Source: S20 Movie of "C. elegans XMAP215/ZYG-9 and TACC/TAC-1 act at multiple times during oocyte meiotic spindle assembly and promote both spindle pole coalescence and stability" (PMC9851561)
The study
ZYG-9 and TAC-1 form a complex that regulates microtubule stability. Oocyte meiotic spindles assemble without centrosomes. The authors use fast-acting temperature-sensitive mutants, shifting the temperature at chosen stages during live imaging to ask when the complex is needed.

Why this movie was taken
It belongs to the metaphase upshift experiments. A zyg-9(or1984ts) oocyte (one text citation says or634ts; the caption says or1984ts) was filmed inside an immobilised whole worm by spinning disk confocal and rendered in 3D in Imaris. It was shifted from 15°C (permissive) to 26°C (restrictive) after a bipolar spindle with aligned chromosomes had formed. Teal: GFP::ASPM-1, spindle poles. Magenta: mCherry::H2B, chromosomes. Single view. An orange sphere, not biological, marks the upshift; it is absent from the first frame and present in the last, so its exact timing is unsure. Z-stacks every 10 s, played at 5 frames per second; no printed clock. The caption says it runs to the end of meiosis I. Scale bar 1 µm.

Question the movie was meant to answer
When ZYG-9 is inactivated at metaphase, what do the spindle poles and chromosomes do through the rest of meiosis I?

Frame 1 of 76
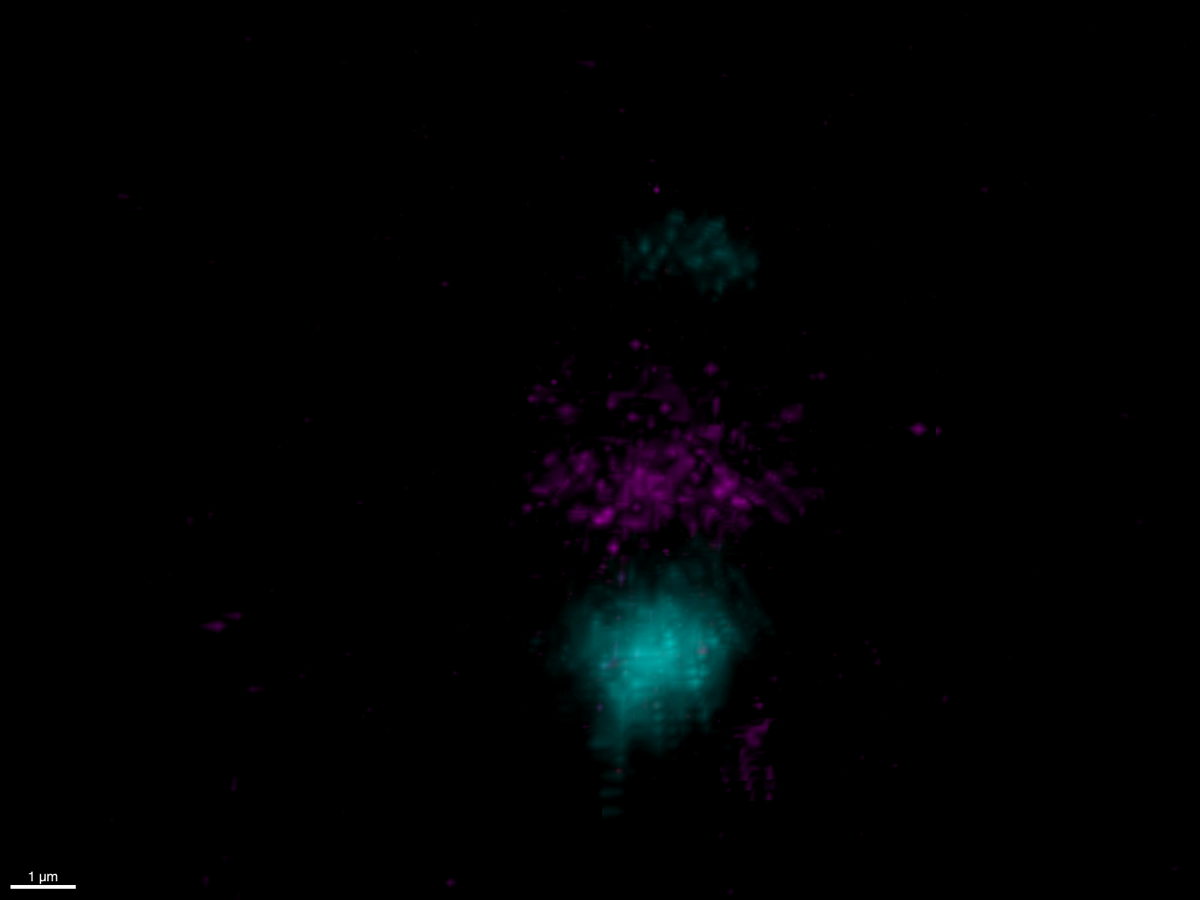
The oocyte has built a bipolar meiosis I spindle and gathered its chromosomes between the poles, which is the starting condition this experiment needs. GFP::ASPM-1, which concentrates where microtubule minus ends are focused, labels two separate poles roughly 6 µm apart, and mCherry::H2B forms a band about 4–5 µm wide between them. The band is ragged and the six bivalents expected in C. elegans cannot be told apart, so I can support overall alignment but not the position of each bivalent. One pole carries much more ASPM-1 signal than the other. This may be a real asymmetry, but in a single rendered view depth or tilt could also cause it.

Oocytes lack centrosomes, so in other work microtubules have been found to assemble near the chromosomes and then be sorted and gathered into poles by motors and crosslinkers. The spindle normally then shortens, rotates end-on to the cortex and segregates homologs, discarding one set in a polar body. ZYG-9, with TAC-1, regulates microtubule stability during this process. No upshift marker is present yet, so ZYG-9 is presumably still functional at 15°C. Inactivating it now asks whether poles already built still need it to stay intact, and whether chromosomes can separate without it.

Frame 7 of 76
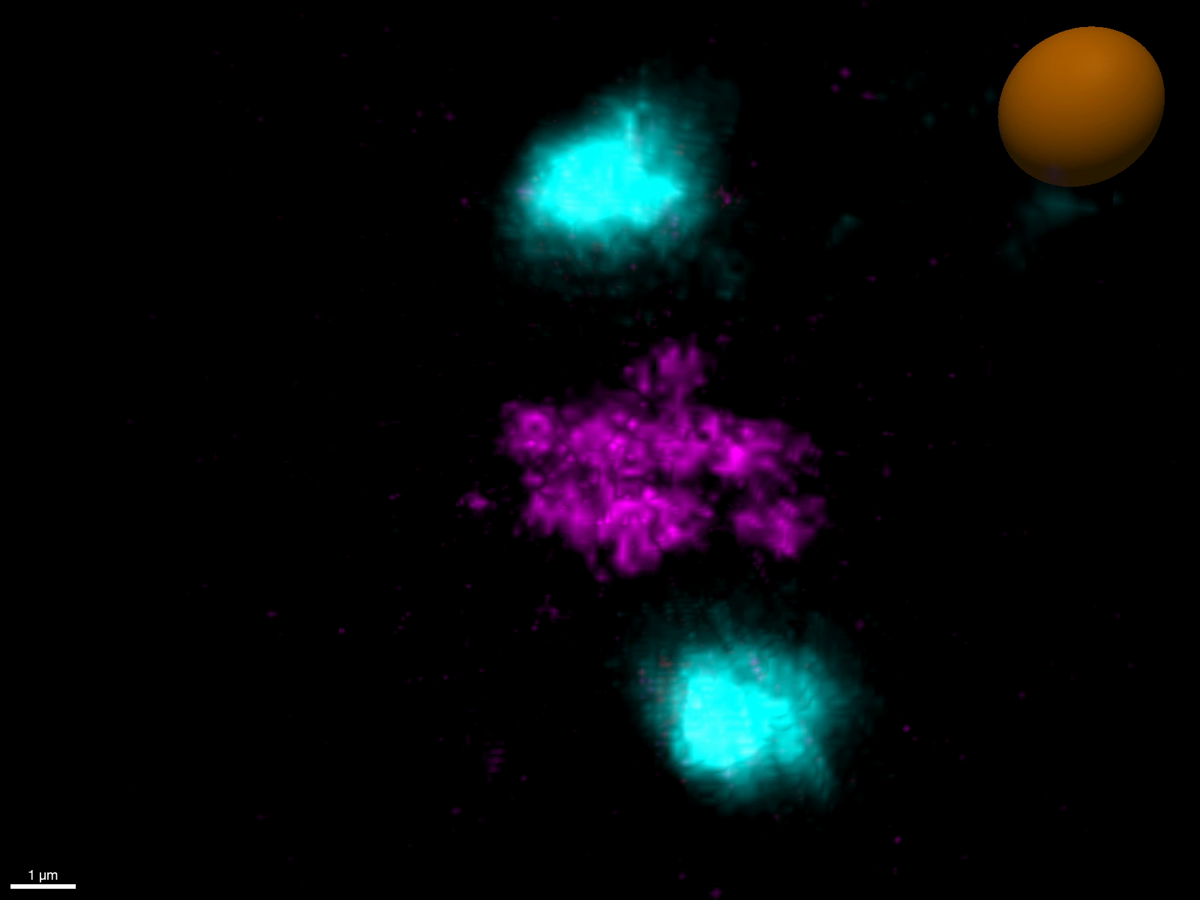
The spindle keeps its bipolar form through the first minute after the upshift, whose marker is present by frame 2, about 10 s in. ASPM-1 remains gathered in two compact poles, with no extra pole and no fragmentation, so minus ends are still focused. If ZYG-9 is already losing function, existing poles do not collapse at once.

The distance between pole centres rises unevenly from about 5–6 to 8.5 µm. The spindle may be lengthening, perhaps from altered microtubule stability or sliding, but a change in tilt would look similar; the chromosome band's width changes little. ASPM-1 and H2B brighten together, which points to better optical access rather than recruitment. The initially faint pole now matches its partner, so the early asymmetry was probably largely depth or tilt.

The chromosomes stay between the poles as a lumpy mass, with gaps and one clump jutting poleward. They have not split into two sets, so anaphase separation is not evident.

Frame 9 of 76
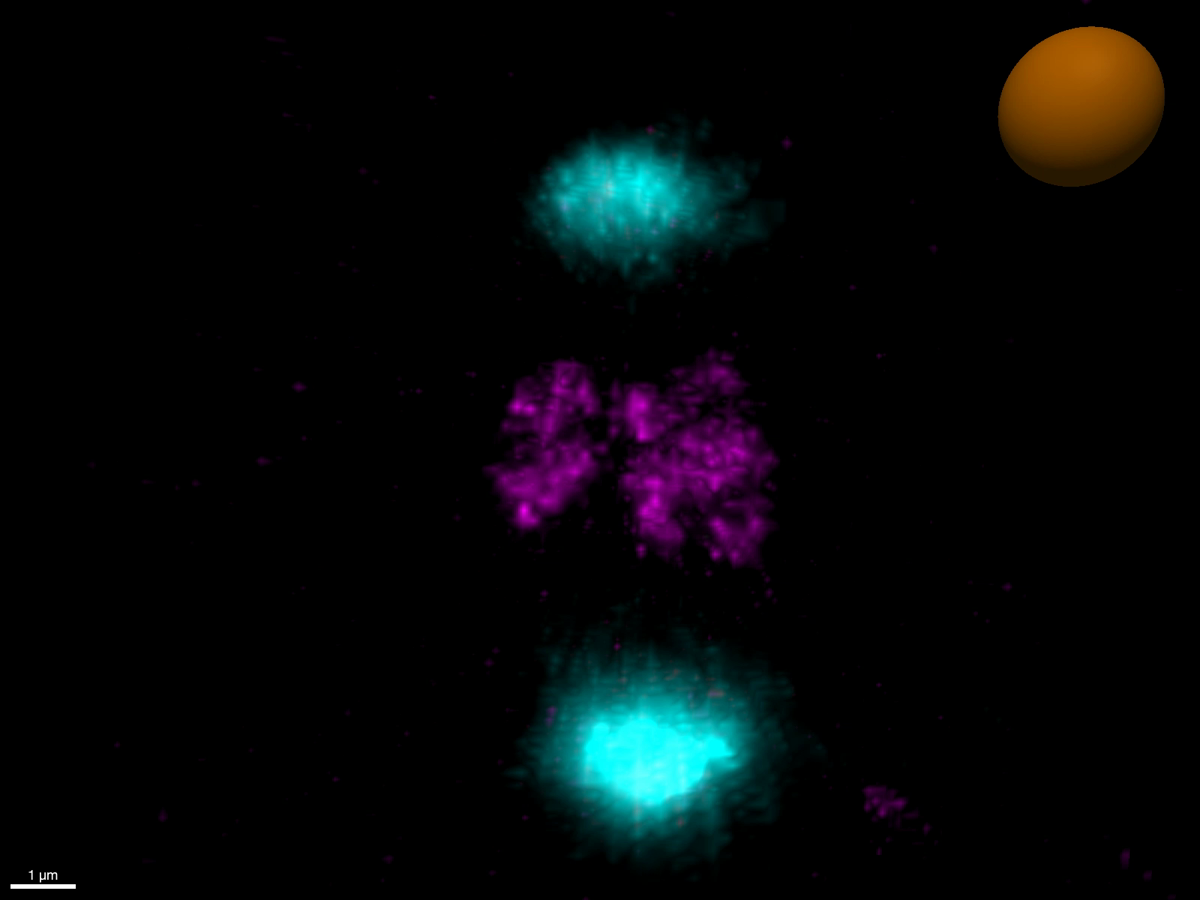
The spindle is still bipolar and metaphase-like about 80 s into filming, with no sign yet that loss of ZYG-9 has undone it. ASPM-1 stays in two coherent poles. Their spacing goes from about 8.4 to 9.2 and back to 8.6 µm, so the earlier rise has not become steady lengthening. One pole dims while the other stays bright, and with this much fluctuation in signal, depth is a likelier cause than lost minus-end focusing. The spindle axis swings by roughly 15°, mostly in the last 10 s, by true rotation or by movement of the oocyte.

The chromosomes now resolve into clumps separated by gaps running pole to pole. Such gaps lie between neighbouring bivalents, whereas anaphase would open one across the spindle. At 70 s most of the H2B forms three side-by-side pairs of lobes, each stacked along the axis, as expected of bivalents with homologs facing opposite poles. At 80 s one clump still shows its two lobes, while the others overlap too much to read. At 70 s a separate clump also sits poleward of these pairs, so at least one chromosome is already off the plate; at 80 s it no longer stands clear, because it moved back or the changed view hides it.

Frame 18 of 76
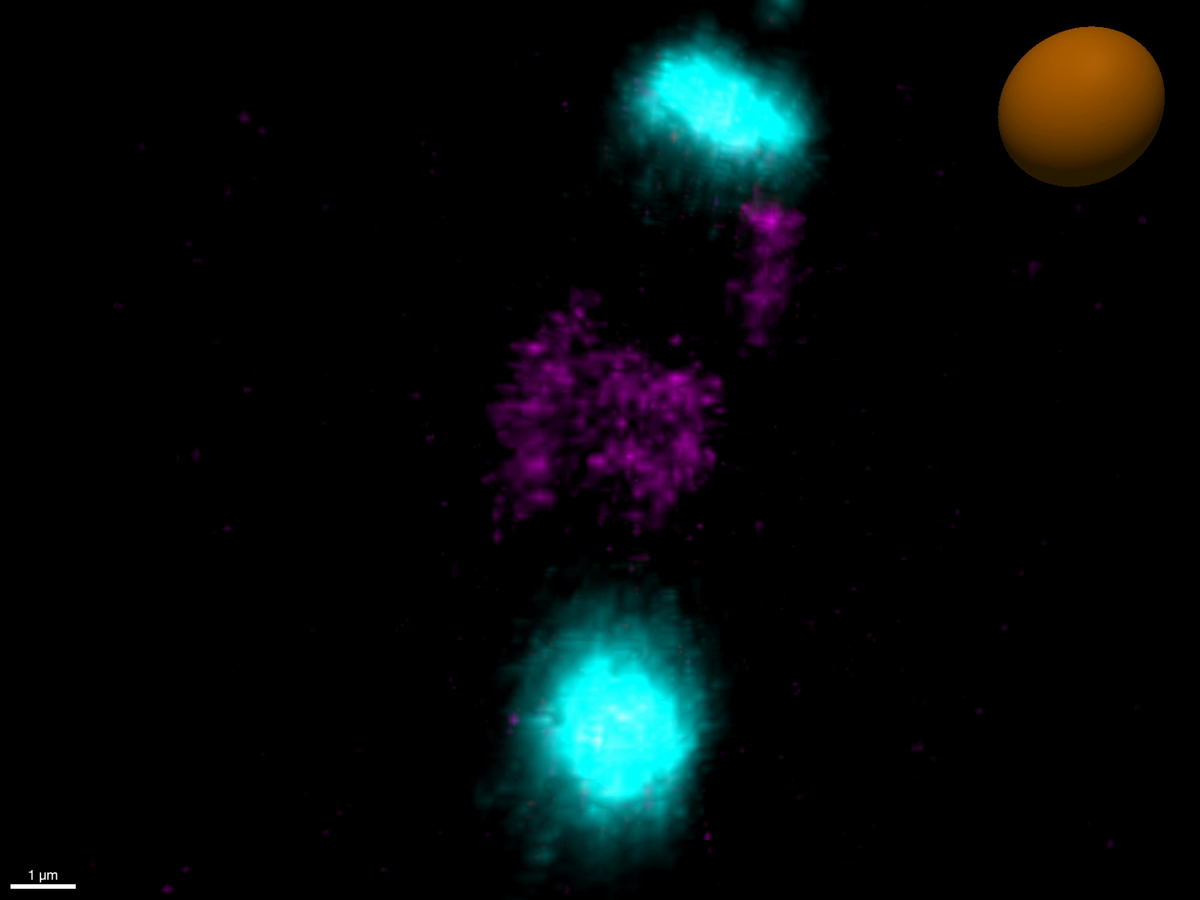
One bivalent appears to lose its place on the metaphase plate and travel toward a pole while the others stay behind. At about 110 s an H2B clump juts poleward, then appears back in the mass. By 130–140 s it is displaced again, and by 160–170 s it stands clear beside the ASPM-1 pole. Its distance from the other chromosomes along the spindle grows from about 1.4 to 2.6 µm in 30 s. Its two-lobed form at 160 s suggests an intact bivalent, both homologs moving together. With no matching set at the other pole, this looks like failed alignment rather than anaphase.

In unperturbed oocytes, bivalents stay within about 0.5 µm of the spindle equator at metaphase and do not oscillate, so this excursion is well outside the normal range. Normal alignment uses both lateral contacts, driven by KLP-19 and dynein, and end-on Ndc80 attachments (PMC10329006). Altered microtubule stability without ZYG-9 could weaken either. Slight misalignment from before the upshift remains possible, since a clump also jutted out earlier.

Both poles stay focused. Their spacing fluctuates between about 7.7 and 9.7 µm, so steady elongation is still unproven. A small ASPM-1 patch beyond one pole is too peripheral to call fragmentation.

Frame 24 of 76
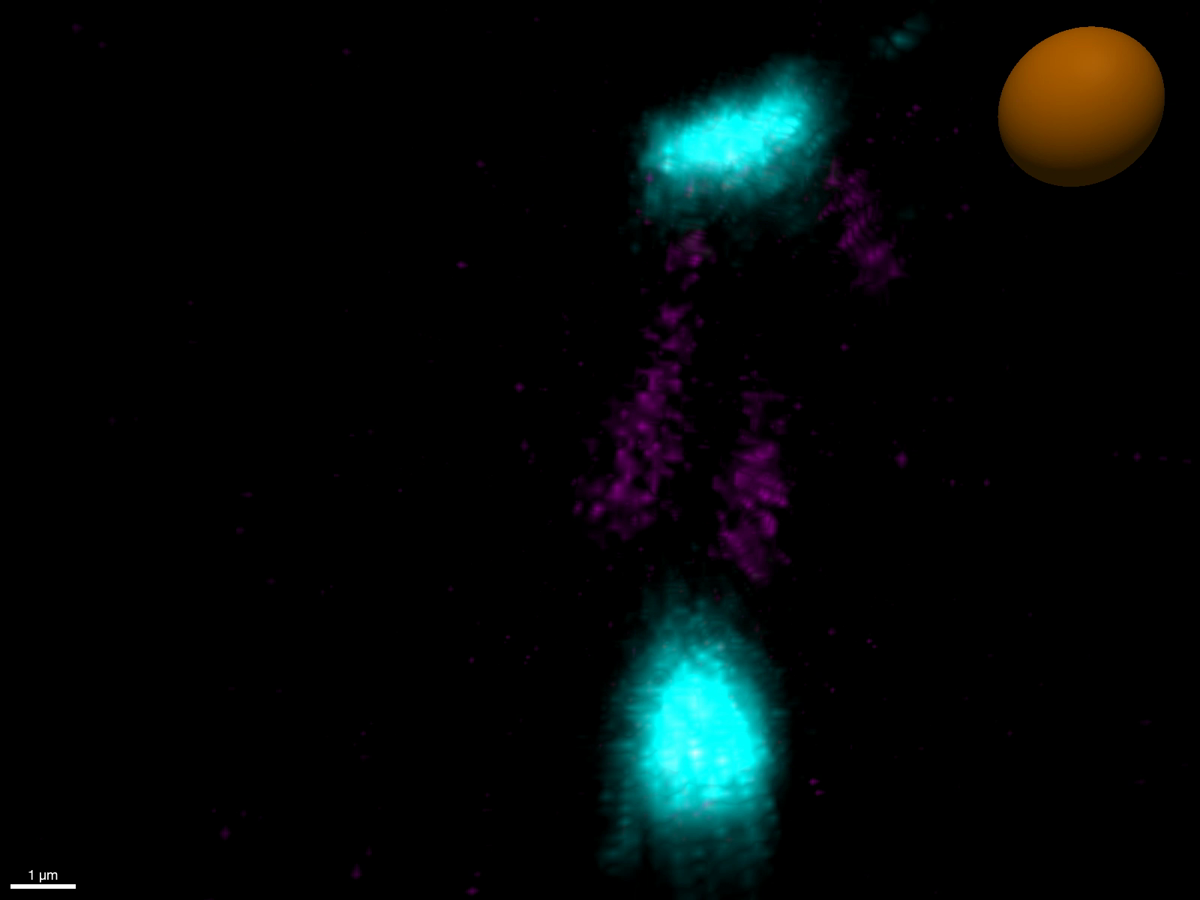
The metaphase plate is loosening further while both poles hold together, so the problem is now in positioning chromosomes rather than maintaining bipolarity. The displaced bivalent does not return: over the next 60 s it stays next to the same pole and shifts about 1 µm sideways, from its inner face to its flank. From about 190 s the remaining H2B resolves into two columns with a gap running pole to pole, which separates neighbouring bivalents rather than homologs. At 210–230 s, material from one column reaches toward the pole that already holds the stray. This could be a second bivalent escaping or one being stretched; the faint, broken signal cannot distinguish them. The other column sits slightly nearer the opposite pole.

This uneven scatter still does not look like anaphase. Probably, without ZYG-9, altered microtubules no longer balance forces on each bivalent. Pole spacing fluctuates between about 8.6 and 9.8 µm without a trend. The pole beside the stray flattens and changes slant, by remodelling or rotation, but stays focused.

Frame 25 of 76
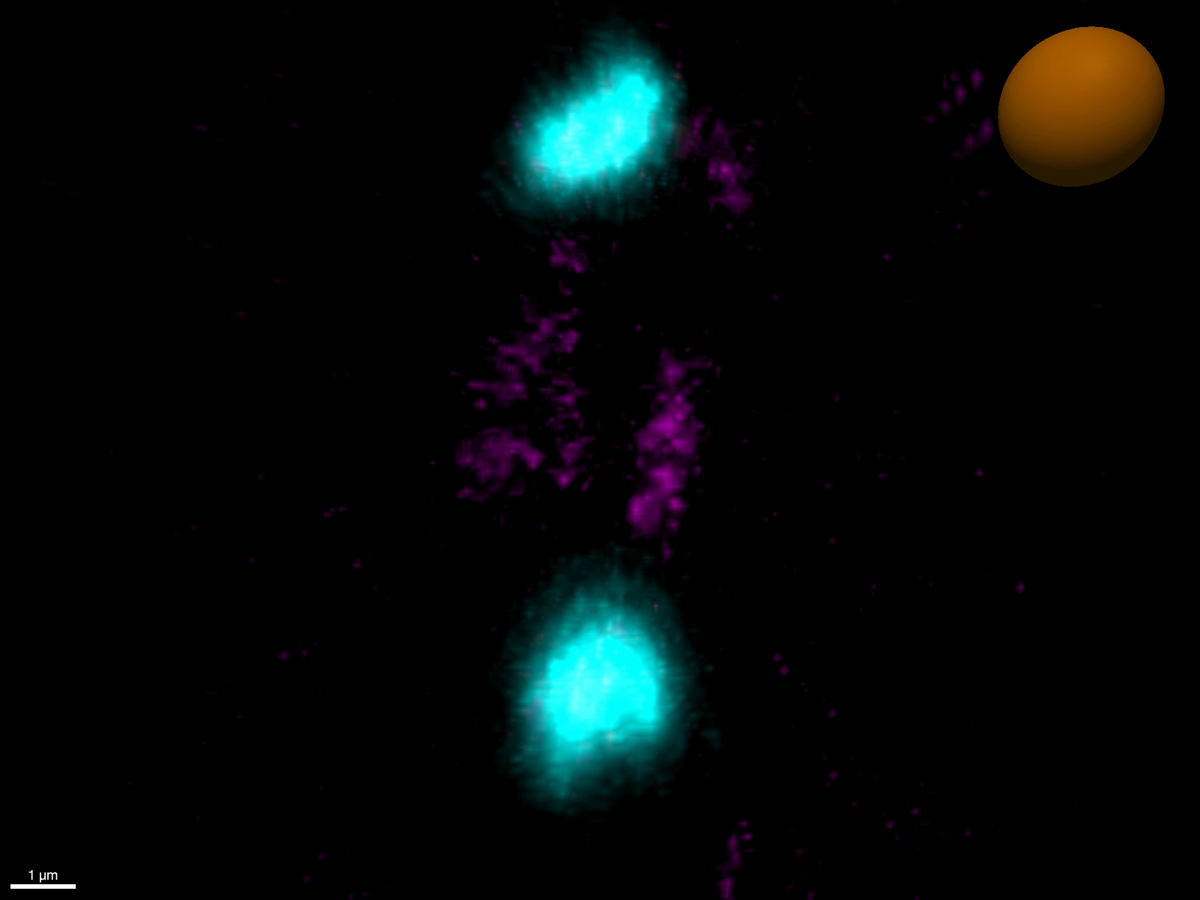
The spindle changes little over these 10 s: two focused ASPM-1 poles still flank a poorly aligned chromosome group, so loss of metaphase order has not yet led to homolog separation. Poles and chromosomes shift together by about 1.5–2 µm, which points to movement of the whole spindle or oocyte. Pole spacing falls from about 9.2 to 8.5 µm, within its earlier fluctuation.

The stray bivalent remains on the flank of the same pole, slightly closer to it, so it is probably still held by spindle microtubules rather than lost to the cytoplasm. The column that reached toward this pole now resolves into several clumps, with a small H2B piece still nearest the pole. That fits separate bivalents at different positions somewhat better than one stretched bivalent, but the signal remains broken. The other column keeps its place.

The peripheral ASPM-1 patch is no longer visible, so it gives no support for pole fragmentation.

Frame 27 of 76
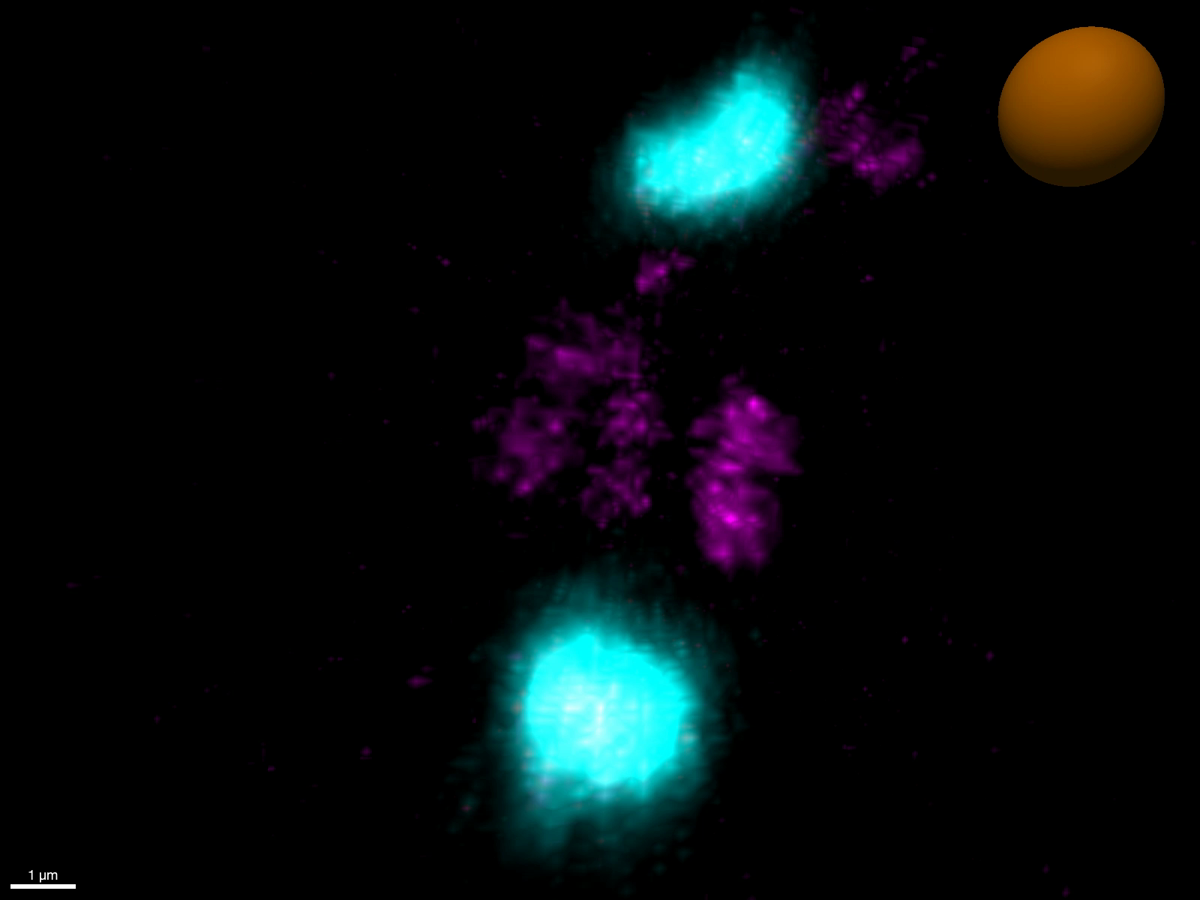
The spindle stays bipolar but disordered over these 20 s, with misaligned chromosomes and no homolog separation. Its axis swings by about 10°, mostly in the last 10 s, as the pole near the stray bivalent moves sideways; spindle rotation, oocyte movement or changing tilt could all do this. Pole spacing dips to about 8 µm and returns to about 9 µm, so there is still no sustained change in length.

That pole's ASPM-1 spreads from a compact oval into a bent bar, while the other stays round. Minus ends there may be less tightly gathered, but the pole remains one piece, and brightening of both markers makes viewing angle or depth a competing explanation.

The stray bivalent stays beside this pole, slightly farther round its flank. The small H2B piece persists without moving closer, supporting real chromatin rather than noise. One chromosome column now shows two stacked lobes, perhaps paired homologs, still touching; the other resolves into several clumps at uneven positions.

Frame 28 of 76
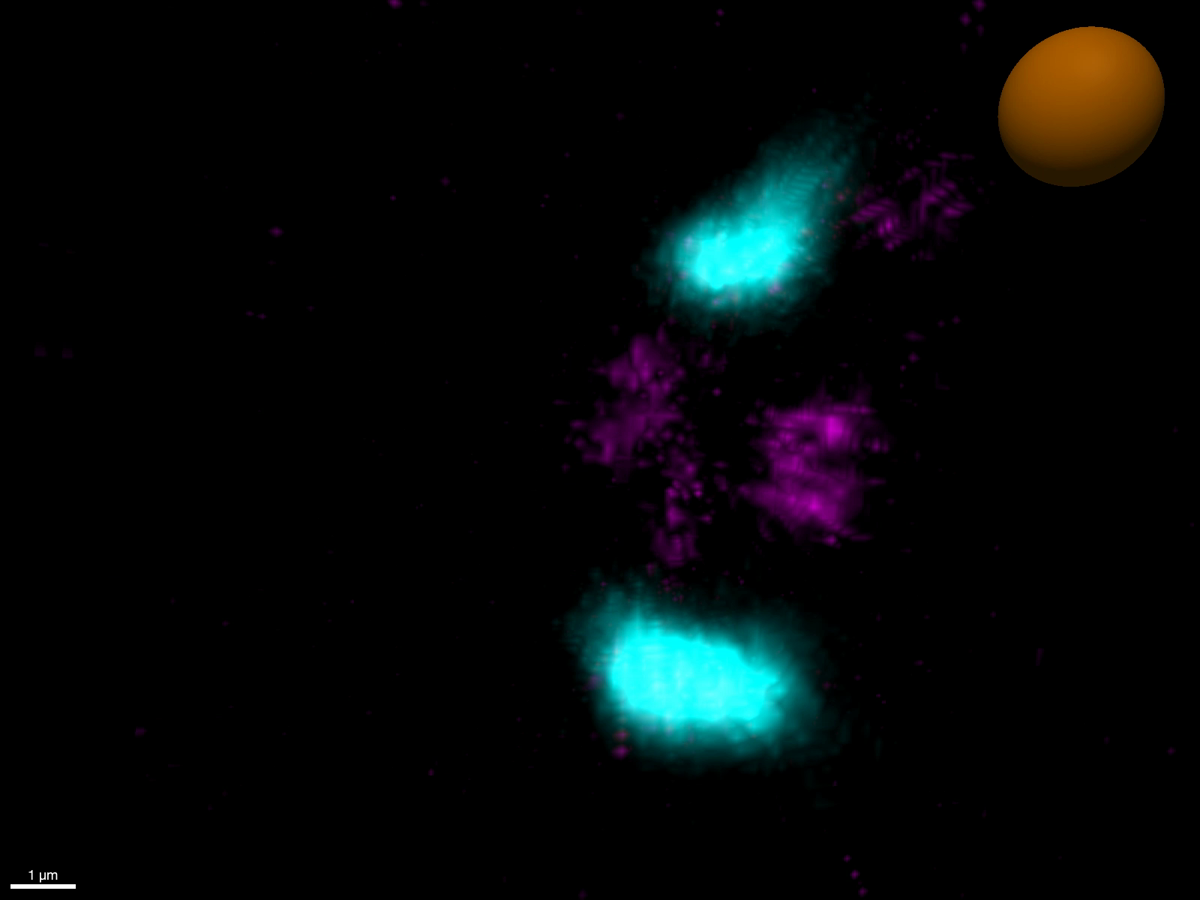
The spindle abruptly appears shorter, but it is still bipolar and homologs have not separated. ASPM-1 pole spacing falls from about 9 to 7 µm in one 10 s step, below its earlier 8–9.8 µm range, mostly because the pole near the stray bivalent moves inward. Oocyte spindles normally shorten before anaphase, but in other work over minutes, so tilt or oocyte movement probably explains much of this. The two-lobed chromosome column also looks shorter and broader. Only persistence would support real shortening.

ASPM-1 at the pole opposite the stray changes from round to a flattened band across the axis, while the other pole has a bright core with a dimmer tail slanting outward. Minus ends could be loosening, yet each pole remains one piece and rotation could expose these shapes.

The stray bivalent moves in the same general direction as its pole, staying on its outer flank, so it is probably still attached. The small H2B piece between that pole and the plate is no longer distinct; it may have merged with the adjacent column or faded.

